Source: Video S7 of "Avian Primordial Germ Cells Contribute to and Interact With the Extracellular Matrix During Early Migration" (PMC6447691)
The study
The authors use transgenic Japanese quail embryos to ask which matrix genes primordial germ cells (PGCs) express, how these cells behave next to fibronectin and laminin, and what happens when integrin β1 receptors are blocked with the CSAT antibody.

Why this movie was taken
It is the baseline recording of one embryo (embryo 2) before CSAT injection; the same embryo was filmed again afterwards in another movie. It shows the central germinal crescent, an extra-embryonic region, of a cultured HH5 embryo. All cells carry the transgene: nuclei are blue (H2B-Cerulean) and cell bodies green (Dendra2). PGCs are recognised as larger and brighter than surrounding cells. Red is an injected fluorescent antibody against fibronectin (AlexaFluor 594). Single panel, confocal, 20x with 1.5x zoom, seen from the dorsal side; each frame is a projection of 3 optical slices (2.3 µm each). Frames are 1.5 min apart, about 28 min in total. Anterior and extra-embryonic tissue are at the top, embryonic tissue towards the bottom. Scale bar 50 µm.

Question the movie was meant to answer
Before any blocking antibody is added, how do the PGCs behave, in position and shape, over about half an hour?

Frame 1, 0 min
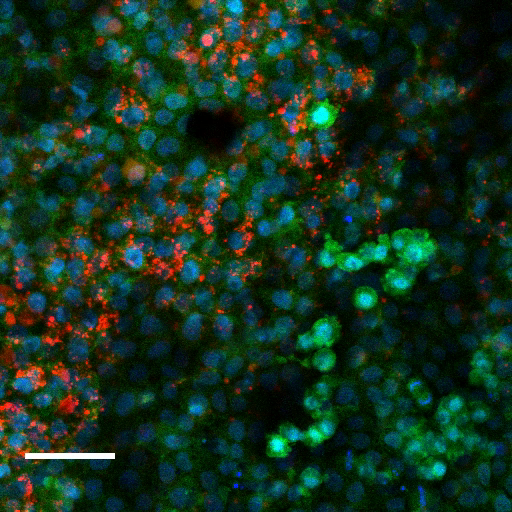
Primordial germ cells (PGCs), the founders of eggs and sperm, are gathered here in the germinal crescent. In birds they arise in the epiblast, reach this extra-embryonic zone early, and later enter the blood to travel to the gonads. Until then they sit among epiblast, endoderm and matrix, where fibronectin could give integrin β1 receptors a foothold. CSAT will later block those receptors, so this untreated half hour shows how much PGCs shift and reshape on their own.

At the start, the PGCs, large and rich in Dendra2, are mostly grouped in short chains and clumps, suggesting contact with one another, while one sits alone farther anterior, beside fibronectin deposits. Their shapes already differ: one is smooth and round, several have ruffled or knobbly edges that may be blebs or short protrusions, and a thin process reaches out beside another. A still frame cannot say whether any are migrating.

Fibronectin appears as granules around smaller somatic cells and is sparse near most PGC groups, although matrix outside this roughly 7 µm slab would be missed. The tissue is proliferating: H2B marks two separated chromosome sets in an anaphase cell near the PGCs, and bar-like chromatin nearby probably marks metaphase plates.

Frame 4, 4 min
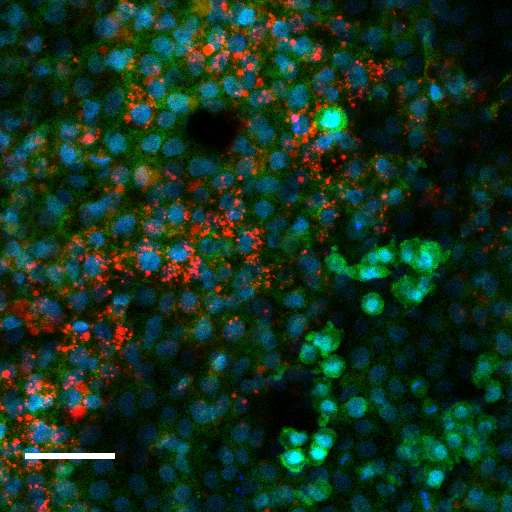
The PGCs are reshaping and changing places within their groups while staying near one another. Near the embryonic side, four cells strung in a bent chain draw into a compact two-by-two block within 4 min, its end cells closing from about 29 to 18 µm, and the two cells just anterior to them come into line. These shifts exceed the displacement of about 5 µm shared by PGCs and somatic neighbours, which could be tissue flow or sample drift and is not evidence of migration.

Ruffles and knobs come and go between frames on several PGCs, consistent with blebs driven by cortical actomyosin, although these markers cannot show that. The solitary anterior PGC becomes smoother, while the round one by the upper chain stays quiet, so activity differs from cell to cell. The thin process noted earlier shrinks to a fragment, either retracted or outside the slab.

Mitosis advances in the surrounding cells. The anaphase cell now appears as two daughters, their H2B-marked chromosomes still condensed and drawn farther apart. Beside the block, one bar-like plate rotates by 1 min and splits into two sets by 3 min, so it was a metaphase plate entering anaphase; another plate stays intact. Fibronectin granules travel with somatic cells, suggesting attachment to their surfaces or uptake.

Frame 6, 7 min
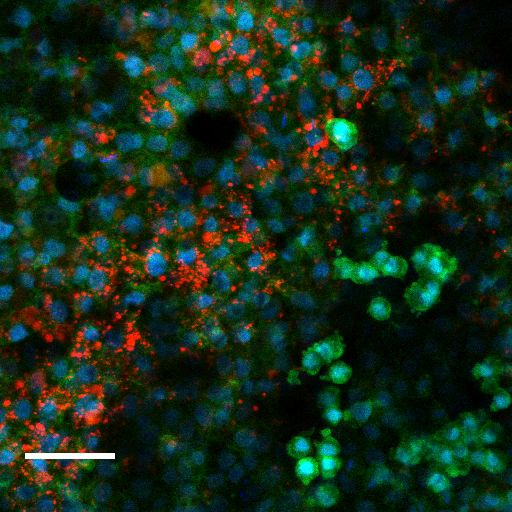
The PGCs keep remodelling their contacts and surfaces without leaving their groups. In the anterior chain, two PGCs that lay side by side slide into single file while the gap to the neighbouring clump widens, so these contacts look loose. PGCs and somatic cells still share a drift of a few micrometres; the solitary PGC goes farther, but so does the somatic nucleus beside it, so local tissue movement probably carries it. It also changes from round to ovoid.

Small knobs persist or appear on several PGCs, including one facing the gap beside the middle group, while the quiet PGC stays round. The fragment of the earlier process is now larger and lobed, making complete retraction less likely.

The metaphase plate that was still intact at 4 min has split into two separating sets by 6 min, a second nearby cell entering anaphase. Somatic nuclei around the PGCs fade while most PGCs remain sharp. The slab is probably shifting in depth, which suggests that these PGCs lie at a different level from the dividing somatic sheet, perhaps in the space beneath the epiblast.

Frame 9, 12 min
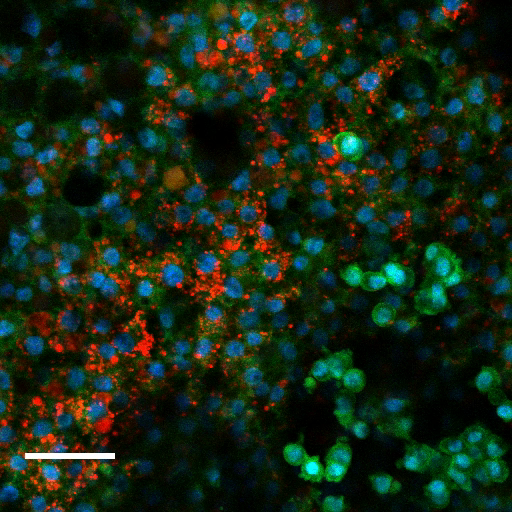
The PGCs loosen and regroup their contacts but still do not disperse. The two-by-two block near the embryonic side opens again: its anterior left cell moves against the shared drift, widening the gap to the cell opposite from about 15 to 26 µm while keeping contact with the cell below. The compaction seen earlier was therefore reversible, probably through weak adhesion and cortical contractions.

In the anterior chain, PGCs become rounder and most knobs disappear, although a slab now cutting nearer the cells' middles could hide surface blebs. The lobed fragment draws in against the middle group and becomes compact, consistent with a retracting process or a cell fragment. Beside that group, the largest PGC aggregate of the field, dim and blurred at first, sharpens into about a dozen closely packed cells, some with knobs, while the somatic nuclei around it fade. It therefore probably lies deeper than the dividing somatic sheet.

Somatic nuclei travel roughly 5 to 10 µm, at different rates across the region, so tissue deformation or depth change probably adds to any rigid drift. The solitary PGC stays ovoid and again follows its neighbour. A fibronectin aggregate stays beside the same somatic nucleus, supporting a stable association with that cell.

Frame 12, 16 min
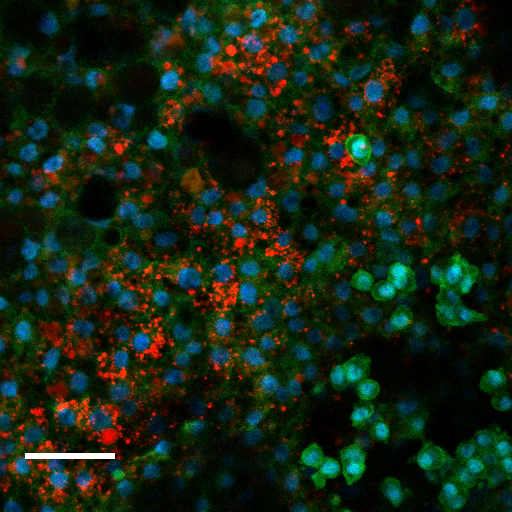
The PGCs switch from rounded towards angular, locally polarized shapes, yet stay in their groups. In the anterior clump, a smooth, round cell outline gains a neighbouring wedge that first appears as a separate sliver and then joins a nucleated, tapering body with a point roughly 10 µm long. This could be an actin-driven protrusion or a stretched PGC entering the slab. In the block near the embryo, the lower left PGC puts out a narrow posterior lobe of about 10 µm at 15 min, joined to its body when first seen. Other PGCs also develop corners, including the previously quiet one.

The groups keep flexing. The anterior chain folds as its middle cell slides beneath its neighbour, while an elongated PGC in the middle group rounds up. The opened block holds most of its spacing and moves with the tissue, which carries most cells about 5 to 10 µm.

The small fragment now lags behind the middle group and fades. Its earlier drawing-in was therefore not lasting retraction, and a detached cell fragment seems likelier. The solitary PGC remains ovoid and still travels with its fibronectin-rich neighbours, so nothing yet shows independent migration.

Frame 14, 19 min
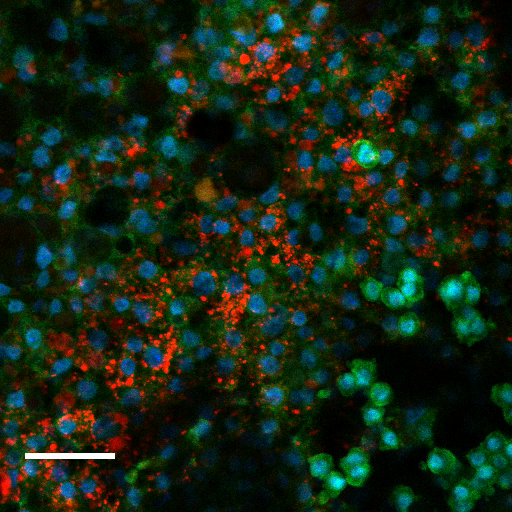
Several PGCs round up again and contacts tighten, so some of the angular shapes were transient. In the clump farthest right along the anterior edge, the pointed process shortens by 18 min and is gone at 19 min, leaving a compact body with short knobs. Retraction by cortical contraction is likely, although the process could have left the slab. The angular PGC below the neighbouring chain also becomes round. In contrast, the posterior lobe on the block's lower left PGC broadens and persists.

In the middle group, two PGCs that were narrowly apart now touch. The loose block near the embryo partly closes as its left pair moves posteriorly, while its right pair lags behind the tissue. Its lower left cell goes farthest, about 9 µm, broadly towards the side where its lobe lies, which could be protrusion-led crawling or a pull from a contact outside the slab. The groups are therefore still flexing without dispersing.

PGCs and somatic nuclei mostly share a 5 to 9 µm displacement. The solitary PGC rounds up but keeps its fibronectin-rich neighbours, again indicating passive transport. The small fragment persists, so its earlier fading was probably a depth effect.

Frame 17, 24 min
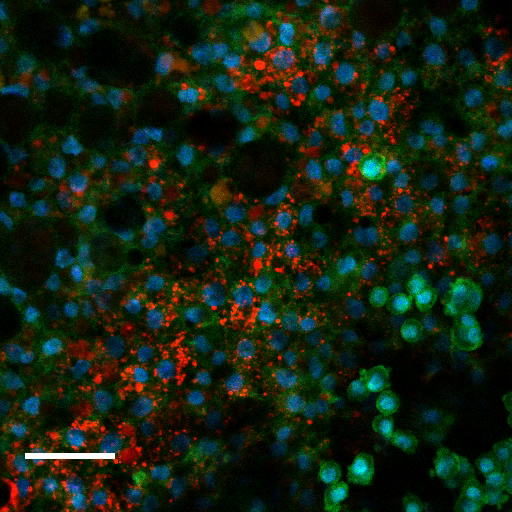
The PGCs keep trading contacts inside their groups, still without dispersing. In the anterior chain, two PGCs that were stacked and partly overlapping swivel around each other, one shifting about 5 µm farther, while their nuclei stay about 8 µm apart; all cells of the chain become round and smooth. In the middle group, the cells open into a more evenly spaced arc as the posterior one swings outward and tapers, perhaps pulled between its contacts or extending a protrusion. In the block near the embryo, the stacked right pair now shows one nucleus, probably because one cell left the slab, while the lower left PGC, its posterior lobe still present, moves away from it.

The upper PGC in the neighbouring clump broadens and its nucleus dims, so the slab may be cutting nearer its ruffled surface.

Somatic nuclei move about 5 to 10 µm, mostly posteriorly and sideways, and fibronectin granules travel with the same cells. The solitary PGC follows that movement and stays round. Fibronectin remains sparse around the grouped PGCs, so their contact changes show no visible link to these deposits. The small fragment still persists, now next to a fibronectin-positive body in the somatic layer.

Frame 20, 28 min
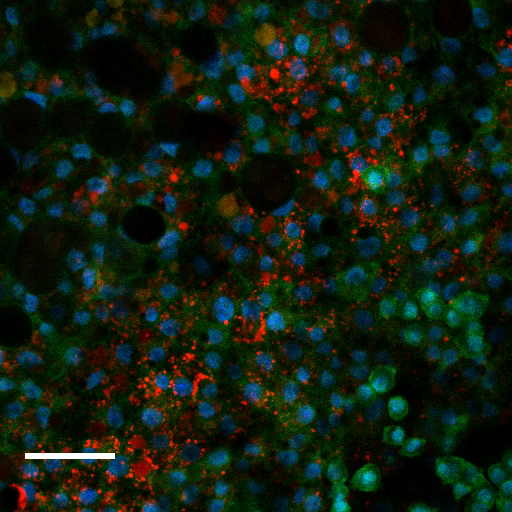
The PGCs keep adjusting contacts and outlines without leaving their groups. In the middle group, the third and fourth cells, previously touching, part by about 2 µm as the last two become angular. The rearmost cell meanwhile closes on the large neighbouring aggregate, from about 26 to 20 µm between cell centres. The gap between the anterior chain and its neighbouring clump fills by 27 min, either through new contact or a cell entering the slab. More somatic nuclei appear among the PGCs while several PGCs blur and the solitary one dims, so focus is probably shifting toward the somatic layer that carries the fibronectin.

Somatic nuclei move about 9 µm, but cells of the middle group shift only 2 to 8 µm, as expected if PGCs are loosely coupled to that sheet; uneven tissue deformation could do the same. Beside two somatic nuclei, fibronectin granules give way to short streaks, perhaps matrix aligned along cell edges or a deeper slice through it.

Over 28 min, these untreated PGCs reshape repeatedly and swap contacts, but show no clear directed migration.

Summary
PGCs in the germinal crescent wait between somatic layers before entering the blood. In this untreated embryo they held loose contacts and kept reshaping. Near the embryonic side, a bent chain compacted into a two-by-two block by 4–7 min, opened by 12 min and partly closed by 19 min. The anterior chain repeatedly slid, folded and swivelled, and the middle group reached a spaced arc by 24 min. Around the PGCs, two somatic-like cells entered anaphase by 3 and 6 min.

Knobs and ruffles came and went. One wedge-shaped cell with a point about 10 µm long appeared at 16 min, and by 19 min a compact body stood in its place. A posterior lobe on one PGC of the block, first seen at 15 min, lasted to at least 24 min while that cell moved posteriorly. Cortical actomyosin probably drives such changes, but it was not labelled.

The whole field also moved. Tracked PGCs ended roughly 34–47 µm from their starting positions, and several somatic nuclei 45–60 µm, mainly in the same direction, so tissue flow or sample drift explains most displacement. The movement was uneven: the middle group's rearmost cell closed from about 40 to 20 µm on the largest PGC aggregate between 10 and 28 min. Fibronectin granules travelled with somatic cells and stayed sparse around grouped PGCs. The slab changed level throughout, from a sheet with dividing cells towards a fibronectin-rich, vacuolated one, and by 28 min this obscured many PGCs.

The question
This movie answers the question partly. For shape, the answer is fairly clear: PGCs alternate among round, knobbly and angular forms within minutes (0, 7, 16 and 19 min), with activity differing between cells. For position, PGCs shift by about 5–10 µm relative to neighbours in their group, and groups can approach each other by about 20 µm, but cells remain in their neighbourhoods; the solitary PGC stays beside the same fibronectin-rich somatic cells from 7 to 28 min. No clear directed migration appears; the lobed PGC of the block is the nearest candidate for active movement.

The tissue moves unevenly and in layers, so no single correction removes the shared movement, and the roughly 7 µm slab changes level. Slow migration, vertical movement and some apparent shape changes therefore cannot be resolved. The movie alone says nothing about integrin β1 dependence.

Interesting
Fibronectin granules stay with individual somatic cells as the tissue moves (7–28 min), and short streaks appear by 28 min. In an HH4 embryo of the same study (Video S6), long fibronectin fibres cross the central crescent, so the antibody can reveal fibres where the slab meets them. The granules here could be surface-bound matrix or antibody taken up by endocytosis. The association is fairly certain, its nature is not. A pH-sensitive antibody conjugate, a control IgG and a membrane marker would separate these.

A small Dendra2-positive body beside the middle group persists from 4 to about 25 min, lags behind the group from 16 min and ends against fibronectin-bearing somatic cells. It may be a shed piece of PGC cytoplasm; in C. elegans, PGCs form lobes that endodermal cells cannibalize and digest (PMC9536838). Confidence is low, because a thin bridge could lie outside the slab. Photoconverting Dendra2 in one PGC, with deeper stacks, would show its origin.

Large rounded voids spread through anterior and lateral tissue from about 6 min, with dark area on one anterior side rising from about 5% to over 40% by 28 min and some nuclei curved against them. They are probably yolk or lipid inclusions in endoderm, exposed as focus shifts ventrally. Confidence is moderate; a lipid dye with an endoderm marker and full-depth imaging would test this.

